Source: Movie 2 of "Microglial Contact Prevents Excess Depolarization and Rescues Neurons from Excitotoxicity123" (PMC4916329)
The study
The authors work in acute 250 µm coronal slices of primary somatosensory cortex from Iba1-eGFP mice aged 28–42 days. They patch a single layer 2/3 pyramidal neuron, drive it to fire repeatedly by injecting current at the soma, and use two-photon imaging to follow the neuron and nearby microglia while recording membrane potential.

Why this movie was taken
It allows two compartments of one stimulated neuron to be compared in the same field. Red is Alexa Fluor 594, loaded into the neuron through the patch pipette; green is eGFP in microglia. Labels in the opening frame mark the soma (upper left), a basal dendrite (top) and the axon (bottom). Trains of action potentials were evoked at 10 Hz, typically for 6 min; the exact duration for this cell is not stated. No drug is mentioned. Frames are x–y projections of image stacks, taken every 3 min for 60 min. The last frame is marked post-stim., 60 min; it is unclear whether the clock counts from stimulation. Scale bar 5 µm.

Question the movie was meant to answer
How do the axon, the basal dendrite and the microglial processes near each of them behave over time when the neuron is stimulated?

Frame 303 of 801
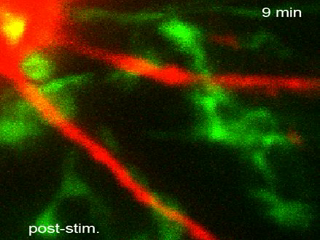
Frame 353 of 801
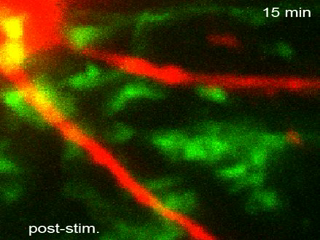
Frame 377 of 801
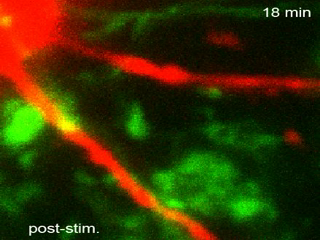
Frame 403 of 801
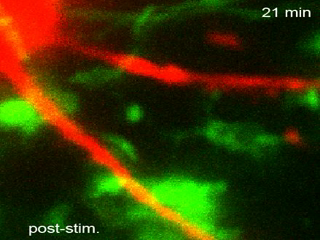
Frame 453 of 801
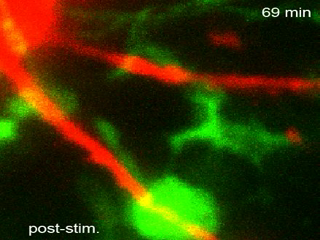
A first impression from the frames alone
The axon swells on its own, before microglia gather on it. Frames: by the earlier measurements the axon is about 9% wider than baseline at 12 min, 17% at 15 and 27% at 18, including stretches with no microglia nearby. The dendrite's first stretch stays within about 5%. The large axonal contact forms at 21-24 min, and over the hour coverage of the farther axon follows width with about a 3 min delay. Known: spiking loads axons with sodium, chloride and water can follow, and swollen cells can release ATP through volume-regulated anion channels. Inference: the swelling may create a local cue that recruits processes, so recruitment need not come directly from spiking. The delay equals one sampling interval, so it is poorly resolved.

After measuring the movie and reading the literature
Fired axon swells before microglia gather on it
In this one neuron the axon, but not the basal dendrite, began to swell before the first large gathering of microglia on it; a second round did not keep that order, and the paper already plots this same experiment.

The axon-first order is seen in one axon and in one of its two swelling rounds; cause is untested in this movie. Silent cells, channel block and ATP imaging are absent, and sampling is every 3 min.

In round one the middle axon widens by 9, 15 and 22% at 12, 15 and 18 min, against a pre-stimulus spread of 1.4%; the dendrite's first stretch stays within 5%. Red is clipped, and brightness alone would add about 5-9%. A clip-tolerant fit gives 0, 8 and 16%. Integrated dye rises 17-23% in the middle axon, only 4-10% in the inner axon, and not in the dendrite. Volume therefore does increase, but the reader's 12 min width is mostly brightness.

Stretches with few microglia swell at least as much as others, and microglia on the axon before stimulation did not widen it. By stretch, swelling precedes green in 19 of 22, 12 of which never pass the green threshold by the width measure. With a looser threshold this falls to 13 of 22, with 6 ties and 3 green-first. Green near the axon is below baseline at 12-15 min and reaches +66% at 24 min, while it falls around the dendrite. On the inner axon, however, the first processes come with the swelling at 15 min, and middle-axon green never clearly exceeds pre-stimulus levels during the first gathering.

Round two goes against the order. At 39 min far-axon green has already risen while width has not. The steady 3 min delay is unresolved. Movie 1 shows red rising at 108 min and green at 114-126 min in three of four bands, but a focus shift there is not excluded.

The paper reports the result with the controls this movie lacks: unstimulated axons stay flat (Fig 1D), TTX stops both steps, and NPPB or P2 blockers stop recruitment but not swelling (Fig 2). In its seven depolarizing cells the axon leads in five and ties in two (Fig 3C). Fig 3A, B appear to show this axon; values read from its curves match mine at r = 0.91 and 0.95.

Swelling as the cue is the authors' own inference, supported by drugs but not proved. Fig 3B shows long depolarizations from just after 12 min and near 39 min, which width follows. The contact also did not form where width rose most, though integrated dye leans weakly the other way.

Verdict: partly confirmed, already reported and plotted, low interest.

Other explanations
1. Clipping makes the width. Explains about 5-9 points and most of the 12 min value, not the 18 min width or integrated red in the unclipped sense. About 5% as the whole cause.
2. Focus or dye loading. Against: dendrite flat or dimming; axon shrinks back at 33-36 min; unstimulated axons flat (Fig 1D). Axon-only depth change not excluded. About 4%.
3. Green bleed-through or squeezing. Against: microglia on the middle axon before stimulation did not widen it (within-bin r = -0.11). About 2%.
4. Sustained depolarization drives or maintains the later swelling. For: plotted Vm jumps just after 12 min, recovers around 33-38 and jumps again near 39 min (Fig 3B); width rises, falls and rises alongside. Against as first cause: the paper says depolarization never precedes the axonal increase; middle-axon red is +8 to +11% during the train. Contributor, about 50%.
5. ATP or glutamate released without swelling, or depolarization itself, recruits processes. Not separable here; round two fits it at least as well. About 35%.

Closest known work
PMC4916329 (source, opened): nearest. Apparently the same cell, same order, same proposed mechanism, with controls and drug blocks; uses fluorescence as the measure of volume instead of width. Left as new: nothing of substance; only the per-stretch timing and the size of the clipping error. 
PMC8128155 (review, passages opened): microglial processes converging on proximal axonal swellings after brain injury; cites the source; injury, not single-cell firing. 
PMC7835517 (review, passages opened): volume-activated anion channels and swelling-driven release; no microglia gathering on axons in the passages read. 
PMC11177392 (search result only, not opened): swelling-activated release of glutamate and ATP. 
Fields and Ni 2010 (ATP from swollen firing axons): known only through the source's citation.

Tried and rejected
Half-height width alone: inflated by clipping. A 3 min delay: lags 0 and 3 tie. Axon-first as a rule: fails in round two and weakens to 13 of 22 stretches under a looser green threshold. Spatial match of swelling and contact: sign depends on measure. Far-axon width after about 48 min: unusable, the axon kinks, beads and fades there. Movie 1 as a clean replicate: focus not excluded.

